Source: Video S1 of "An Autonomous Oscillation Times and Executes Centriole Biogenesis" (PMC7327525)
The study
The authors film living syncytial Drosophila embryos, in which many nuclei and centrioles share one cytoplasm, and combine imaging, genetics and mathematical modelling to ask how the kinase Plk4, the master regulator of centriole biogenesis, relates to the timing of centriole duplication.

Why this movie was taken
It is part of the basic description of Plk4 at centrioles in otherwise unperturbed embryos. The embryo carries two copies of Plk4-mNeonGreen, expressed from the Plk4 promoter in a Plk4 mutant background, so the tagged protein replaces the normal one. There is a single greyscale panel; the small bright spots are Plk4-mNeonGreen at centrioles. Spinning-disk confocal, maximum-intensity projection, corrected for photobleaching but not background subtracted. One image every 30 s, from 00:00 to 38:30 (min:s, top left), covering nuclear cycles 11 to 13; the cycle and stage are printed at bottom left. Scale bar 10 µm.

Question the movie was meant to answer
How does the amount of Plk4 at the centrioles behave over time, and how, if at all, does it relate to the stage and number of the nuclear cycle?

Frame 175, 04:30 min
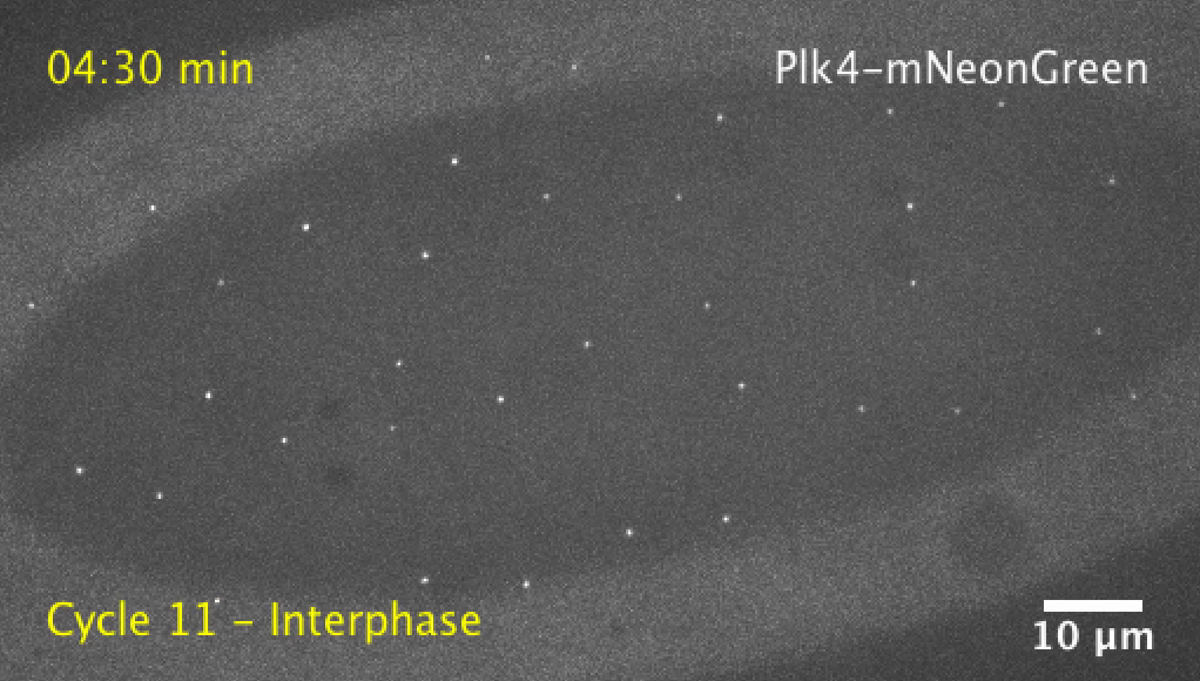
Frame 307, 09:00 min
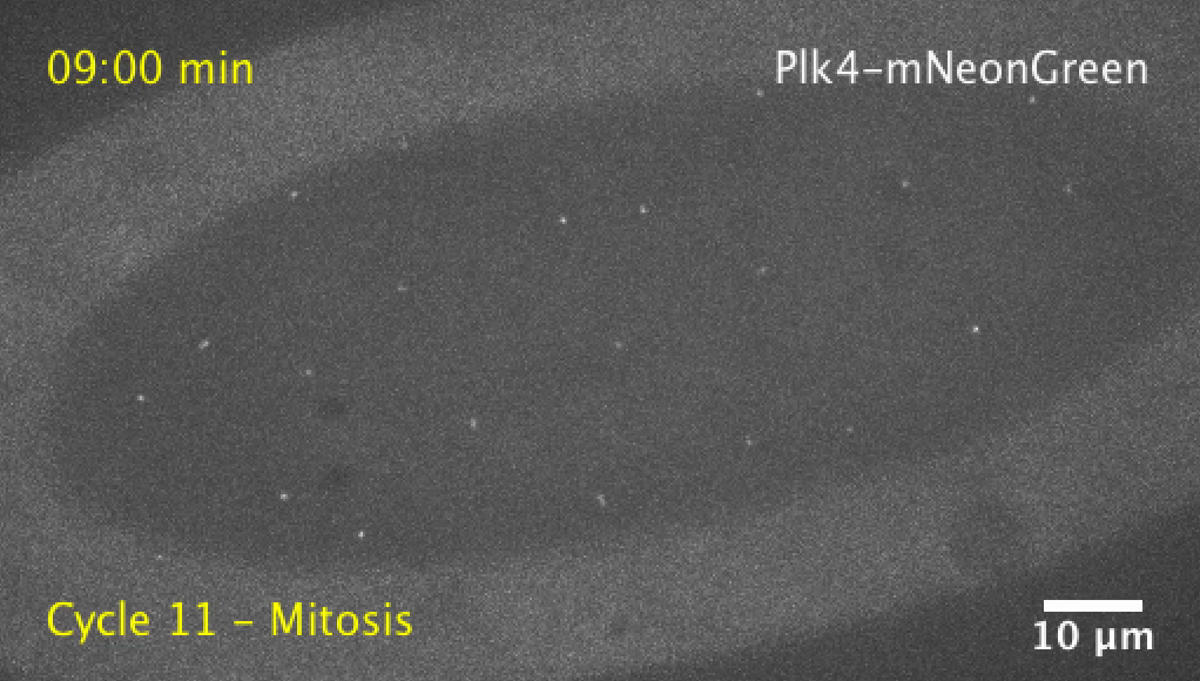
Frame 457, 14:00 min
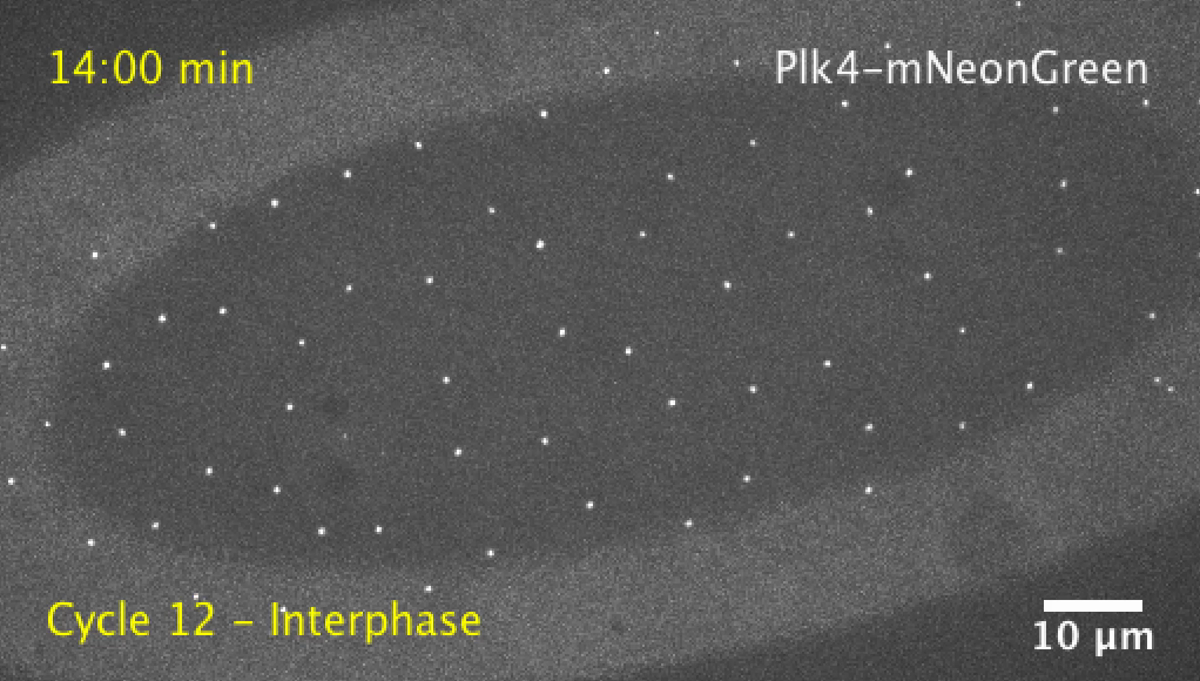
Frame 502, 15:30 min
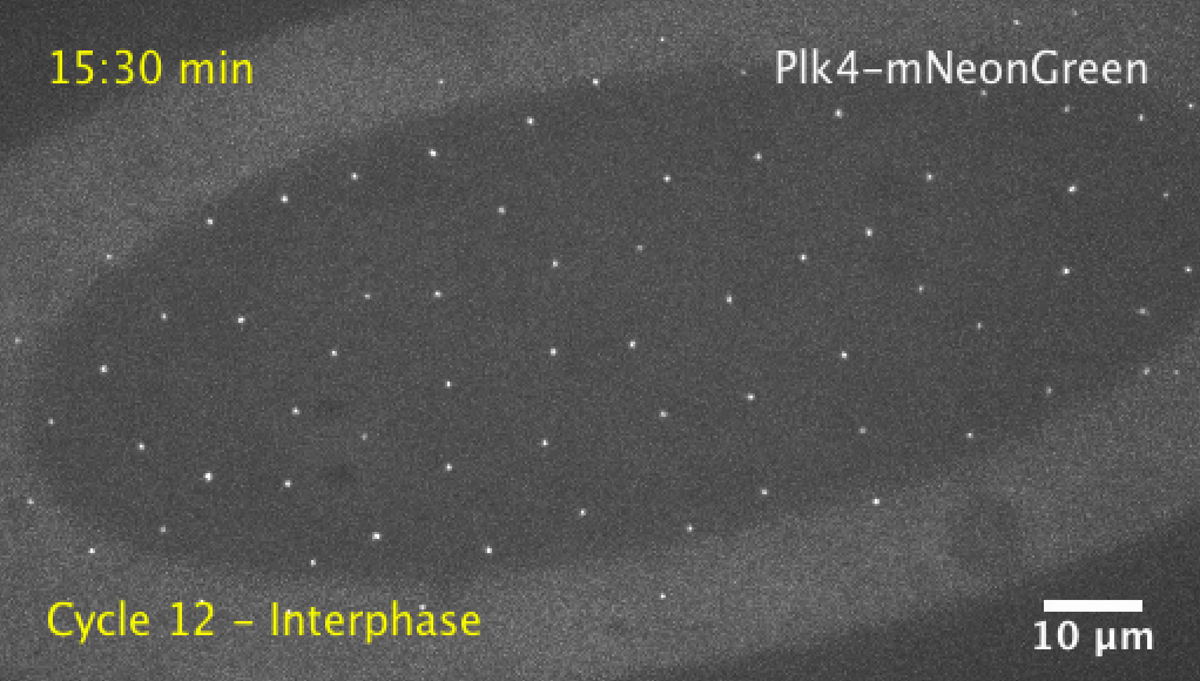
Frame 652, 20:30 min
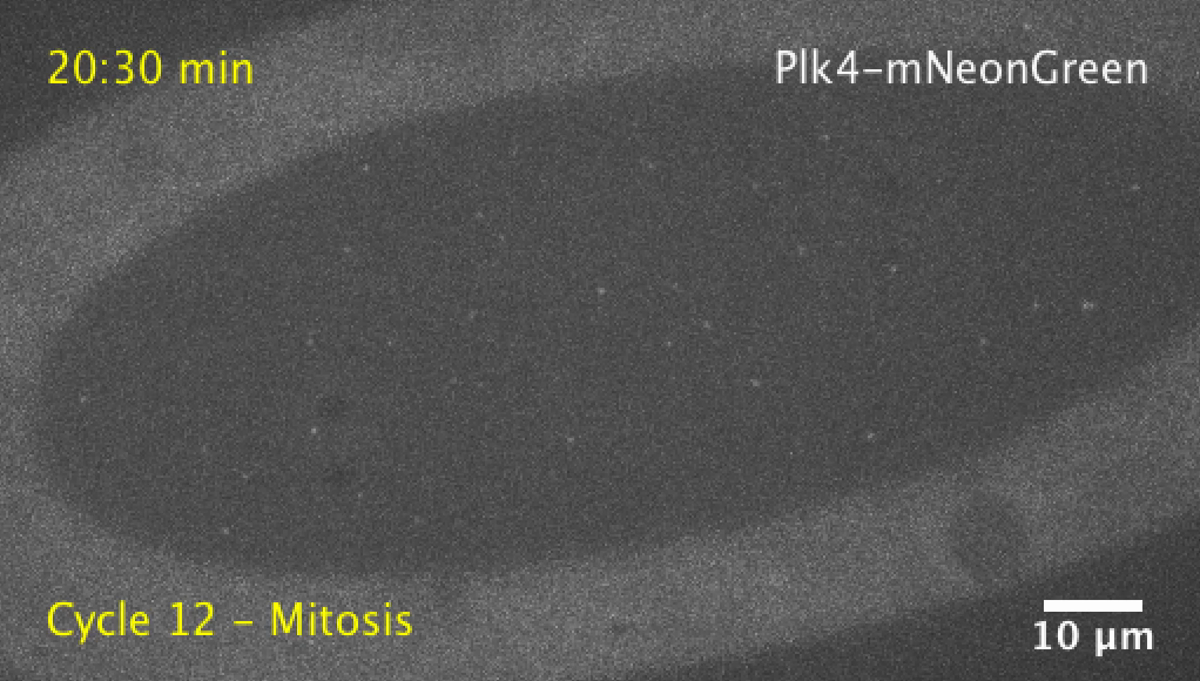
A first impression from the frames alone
The steep part of Plk4 release comes about 3-4 min before labelled mitosis in every cycle, although cycle 13 interphase is about twice as long as cycle 12 interphase. Seen: widespread dimming is clear by 04:00-04:30 (mitosis labelled by 07:30), by 15:00-15:30 (mitosis by 18:00) and between 32:30 and 34:00 (mitosis at 37:00). Cycle 12 interphase lasts about 6-7 min and cycle 13 about 13-14 min. The extra time goes mainly into the plateau and slow slip, not into a proportional stretching of the whole wave. Inference: loading may be tied to mitotic exit and steep release to a signal that rises ahead of mitosis, such as Cdk activity. A self-limiting timer running at a fixed rate would not predict a constant lead, although an oscillator entrained by the cell cycle could.

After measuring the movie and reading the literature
Plk4 release comes later in longer cycles
In this fly embryo the enzyme Plk4 falls to half on the centrioles about 1.6 to 2.8 minutes before mitosis in all three cycles, although the last is much longer, but only 2 of the 6 embryos plotted in the paper keep so steady a lead.

Plk4 builds up on centrioles in each nuclear cycle and is lost around mitotic entry. The first reader saw the steep loss 3-4 minutes before labelled mitosis in three cycles of different length and inferred a pre-mitotic trigger such as Cdk. No data I saw measure Cdk beside Plk4, so that cause is untested.

In this embryo the lead is fairly steady but shorter. Photometry of a fixed number of brightest spots, using their outer ring because about half clip at the peaks, gives half-loss 2.4, 1.7 and 2.8 minutes before the label in cycles 11, 12 and 13, and steepest loss 3.0, 2.0 and 2.0-2.5 minutes before. Figure 1A places nuclear envelope breakdown (NEB) of cycle 12 a minute later than the label, making that lead about 2.7. The onset is not constant: 90% is reached about 3 minutes ahead in cycles 11-12 and 6 in cycle 13. The extra time goes mostly into a broad top and slow slip, though the maximal slope also falls.

The steadiness does not generalise. Reading Figures 1A and S2A by eye, half-loss precedes NEB in 16 of 18 embryo-cycles, by 2-3 minutes in 6 and by 3 or more in none; only 2 of 6 embryos keep the lead within half a minute. Half-loss moves nearly one-for-one with S-phase length when cycles are pooled (slope 0.94), which excludes one timer of equal length in all cycles. But this is carried by differences between cycles: within cycles the slopes are -0.08, 0.82 and 0.57, and time since centrosome separation scatters about as much as lead to NEB. A timer of different length in each cycle therefore remains possible, and fixed lead and fixed fraction fit equally well. Movie mmc4 gives about 2 minutes.

The paper already concludes that the cell-cycle oscillator entrains Plk4: altered Chk1 or cyclin B dose shifts the wave, and in cycle 13 peak time follows S-phase length through Wee1, though not significantly in cycles 11-12. In 6 of 6 plotted cyclin-depleted embryos Plk4 still rises and falls without mitosis, to a higher floor; my own trace of mmc5 was not clean enough to confirm this. Ana2 lacking Cdk sites, present as one copy, left the Plk4 oscillation very similar.

So the traces and the main idea are the paper's. What is left is a measured release-to-NEB interval, which is variable. A two-phase fall in cycle 13, clear in 2 of 6 embryos, could reflect late Cdk; a Cdk1 sensor would be needed. Figures 3, 4, 7 and S3-S8 were not opened.

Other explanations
1. Self-limiting release whose rates differ by cycle, with no pre-mitotic signal (the authors' S-phase model; fitted k1/k2 fall from 0.0048/0.038 in cycle 11 to 0.0013/0.022 in cycle 13): about 30%. For: fits mean curves; my within-cycle scatter does not exclude it; in 6 of 6 plotted cyclin-depleted embryos Plk4 still rises and falls once without mitosis (Figs 5A, S2B), to a higher floor. Against: grp1/2, CycB1/2 and Wee1-/- results at unchanged cytosolic Plk4 (Wee1).
2. Pre-mitotic Cdk trigger at a fixed lead: about 10%. For: this embryo and 1 other of 6. Against: 4 of 6 embryos vary by 1.0-2.3 min; in embryo 3 half-fall is at or just after NEB in cycles 12 and 13; release occurs with mitotic cyclins depleted; one copy of Ana2 lacking its Cdk sites leaves the Plk4 oscillation very similar (PMC9442473).
3. One timer from mitotic exit at the same rate in every cycle: under 2%. Mean half-fall moves from 5.0 to 6.5 to 11.4 min after CS.
4. Artefact (clipping, bleach correction, a sweep across the field): about 3%. Core and wing agree within about 0.3 min at half-fall, Fig 1A has the same shape, and field regions differ by about 1 min.

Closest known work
PMC7327525 (opened, the source) is the nearest: it plots the data and claims entrainment by the cell-cycle oscillator. Left over: only the release-to-NEB interval, measured here and found variable.
PMC9442473 (opened, passages): late-S Cdk/Cyclin phosphorylates Ana2 and helps stop centriole growth; same idea of a late-S Cdk signal. Differs: the Plk4 oscillation is not dramatically altered by Ana2(12A), and it calls the Plk4 decline gradual.
PMC10898259 (abstract; word search for Plk4 found no match): the cell-cycle oscillator sets centrosome growth rate and period; different process.
PMC6777370 (abstract only): in human cells Plk4 peaks and falls in late G1, not at mitotic entry.
PMC9450887 (abstract only): CP110/Cep97 levels apparently entrained by Cdk-Cyclin.
Deneke 2016 and Zitouni 2016 were not retrievable; known here only as citations.

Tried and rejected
Two spot-tracking attempts lost most spots in cycles 11-12 because of drift; not used for timing. Core photometry clips at the peaks, so the wing is preferred. The mmc5 brightest-spot trace has no clean first fall, so it does not independently confirm release without mitosis; that point rests on the published traces. Fig 1A and S2A values were read by eye (assumed error about 0.4 min, included in the bootstrap). Fixed lead against fixed fraction: not separable. Within-cycle regression: not decisive.

